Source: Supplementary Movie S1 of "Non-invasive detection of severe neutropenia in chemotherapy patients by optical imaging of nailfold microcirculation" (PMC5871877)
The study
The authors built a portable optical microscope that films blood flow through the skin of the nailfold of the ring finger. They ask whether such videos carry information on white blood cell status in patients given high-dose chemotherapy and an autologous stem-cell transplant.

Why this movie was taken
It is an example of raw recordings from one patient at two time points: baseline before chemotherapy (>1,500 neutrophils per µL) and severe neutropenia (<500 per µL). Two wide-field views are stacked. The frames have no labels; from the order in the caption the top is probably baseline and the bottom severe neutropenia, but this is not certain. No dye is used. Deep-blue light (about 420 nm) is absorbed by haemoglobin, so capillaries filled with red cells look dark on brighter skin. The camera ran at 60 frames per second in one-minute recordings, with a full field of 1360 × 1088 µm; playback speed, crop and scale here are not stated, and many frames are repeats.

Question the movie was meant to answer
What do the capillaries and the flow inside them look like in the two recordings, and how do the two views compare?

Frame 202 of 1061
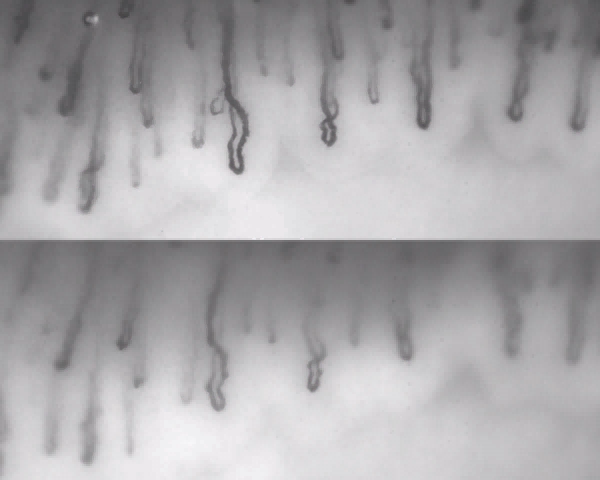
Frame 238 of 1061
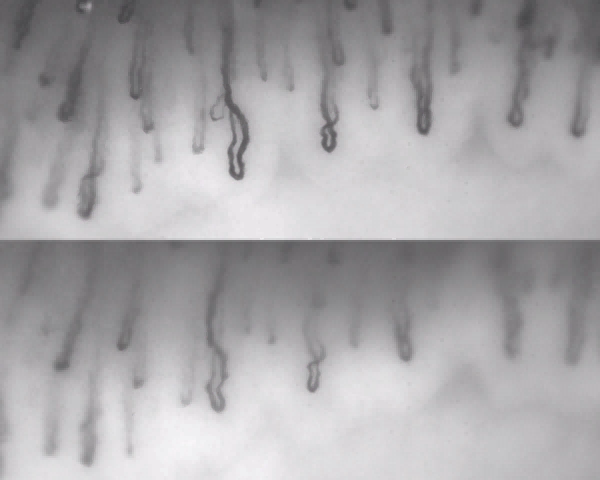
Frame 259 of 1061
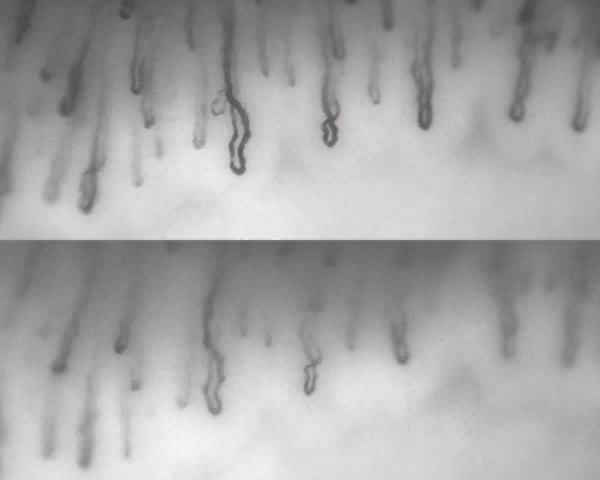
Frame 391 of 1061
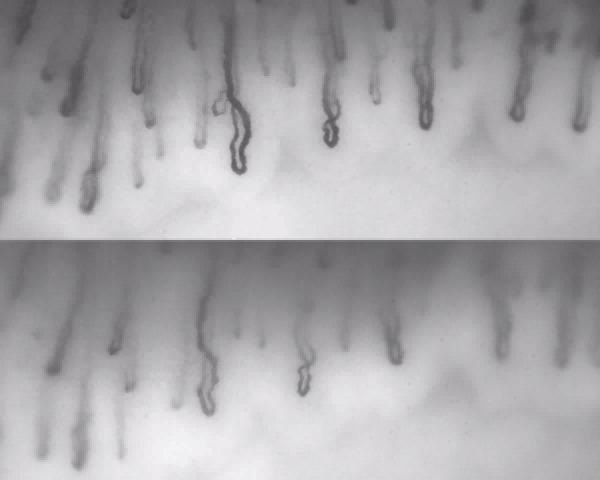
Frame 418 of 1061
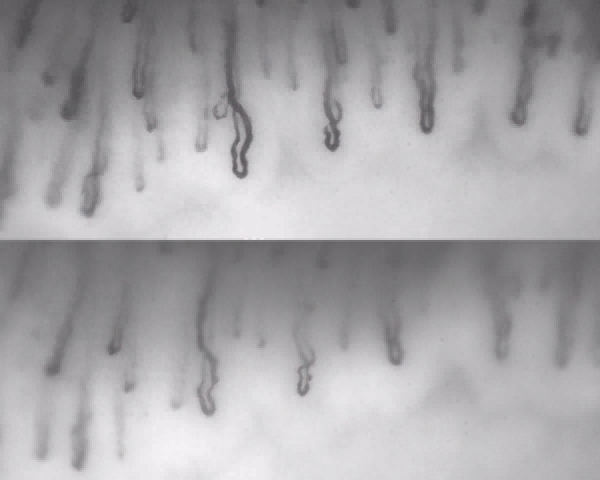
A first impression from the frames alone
Gaps shorten as they travel, whereas a slow leukocyte would be expected to lengthen the gap ahead of it. In the frames, openings begin long below the kink and become short before the apex (154, 185, 469, 718, 848, 892), with the red-cell column refilling behind them. In the classic picture, a leukocyte moves slower than the red cells ahead, so the depleted stretch in front of it should lengthen along a uniform capillary. Shortening suggests one of three things (inference): plasma closing up as trailing red cells catch up; a gap of fixed volume entering a widening lumen; or a leukocyte slowed upstream that now moves with the flow. The sign of this length change could help sort gap types without labels.

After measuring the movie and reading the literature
Blood gaps shorten mostly because the capillary widens
In one human nailfold capillary, clear gaps in the red-cell stream usually get about a quarter to a third shorter on the way to the loop tip, most likely because the vessel widens and all the blood slows, although some gaps may also lose a little volume.

Limits first. Everything here comes from one capillary in one patient in one recording: S1, S2 and S3 share it, and S4 was not measured. No cells were labelled and flow rate was not measured, so what lies inside a gap is untested and the cause is inferred.

The shortening is real. In the S3 space-time map 24 of 28 comparable passages are shorter near the apex than below the kink, with a median ratio of 0.78. In linked camera frames 19 of 22 pairs shorten, median 0.69. S1 gives the same trend over nine passages, and S2 shows one gap at 60 frames per second going from 38 to 14-17 pixels, with a regrowth to 22 pixels at a constriction.

The best explanation is vessel shape. A plug of fixed volume shortens when it enters a wider tube. Missing haemoglobin, which needs no length threshold, keeps a median of 0.97 in linked pairs and stays within 0.80-1.25 in 16 of 22. The time a gap takes to pass a point has a median ratio of 1.00 and is shorter in only 8 of 27 passages. The strongest control is the blood between gaps: its texture slows from about 15 to 10 map pixels per frame and shortens from 23 to 14 pixels, with no steady change in duration. Gaps are therefore not special.

Several measurements go the other way. Five of 22 pairs lose 23-47% of missing haemoglobin, about what an artificial 30% fill produces. Length times area is scattered, with only 9 of 22 pairs within 0.80-1.25. The S2 gap loses about 20-25% of missing haemoglobin, its volume drops 35% between frames 2 and 3, and its constancy afterwards depends on the threshold. Its passage time rises from 2.4 to 4.1 frames, so flow was not steady or the gap grew in time. The lumen widens unevenly. Geometry as the main cause is about 75% likely; red-cell entry in some gaps remains open.

The reader's refutation condition, constant volume because the lumen widens, is met on average but not in every gap. One of the three listed explanations is supported. In this vessel the sign of the length change alone cannot sort gap types, because ordinary blood shortens too. The classic slow-leukocyte picture is not tested by this short, uneven limb.

The source paper prints the shortening event (Figs 4, 5) and a diameter profile (Fig. S21b), but no linking statement was found; several supplement pages stayed unopened. The other opened paper, PMC7763965, counts gaps and, in the passages read, does not follow their length. What is left is an ordinary continuity effect and a caution for anyone measuring gap length.

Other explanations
R1. Red cells enter or catch up on the gap. For: 5 of 22 pairs lose 23-47% of missing OD; S2 loses ~20-25%; S1 thresholded volume falls; specks lie inside gaps. Against: median missing OD 0.97, passage time shorter in only 8 of 27, gap-free blood compresses equally. Main cause 12%; contributor in some gaps ~35%.

R2. Leukocyte slowed upstream and now moving with the flow. For: compatible with roughly constant volume; leading and trailing speeds agree in the narrow stretch of S2. Against: alone it predicts constant length, so widening is still needed. Not a rival for the shortening; untested without a label.

R3. Slow leukocyte with a growing depleted zone, masked by widening. For: passage time longer in 12 of 27, and 2.4 -> 4.1 frames in S2. Against: median ratio 1.00; slowing flow gives the same rise; gap transit (7.0 frames) is not slower than gap-free texture (10.5), though taken at different moments. Untested rather than refuted; 5% as a net effect here.

R4. Artefact of pulsation, blur, resampling or threshold. For: S1 is resampled; S2 volume result depends on threshold. Against as main cause: length falls in 24 of 28 passages at 60 fps. 8%.

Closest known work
Nearest opened: PMC5871877 (source; passages and Figs 3, 4, 5, S21): same movies, the shortening event and a diameter profile are printed; gap length against position is not. What is left as new is only that link, in one capillary. PMC7763965 (opened, passages only): automated gap counting with space-time maps; no length change in the passages read. PMC5937607 (search abstract only): simulated slow cells form trains. Schmid-Schoenbein and Sinclair are known here only through the source text. Shortening of a fixed volume in a wider tube is ordinary continuity (established knowledge).

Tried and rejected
S1 thresholded volume fell 45%; given less weight than the full-resolution measures, but reported as evidence against. A dark wake behind gaps looks striking in the S3 map, but local temporal averages were subtracted from that map and raw S1 showed no before/after difference (0.03 vs 0.3 grey levels), so no claim is made. Red-cell transit just before and after each gap was too noisy. A first centreline script failed and was replaced in a check.

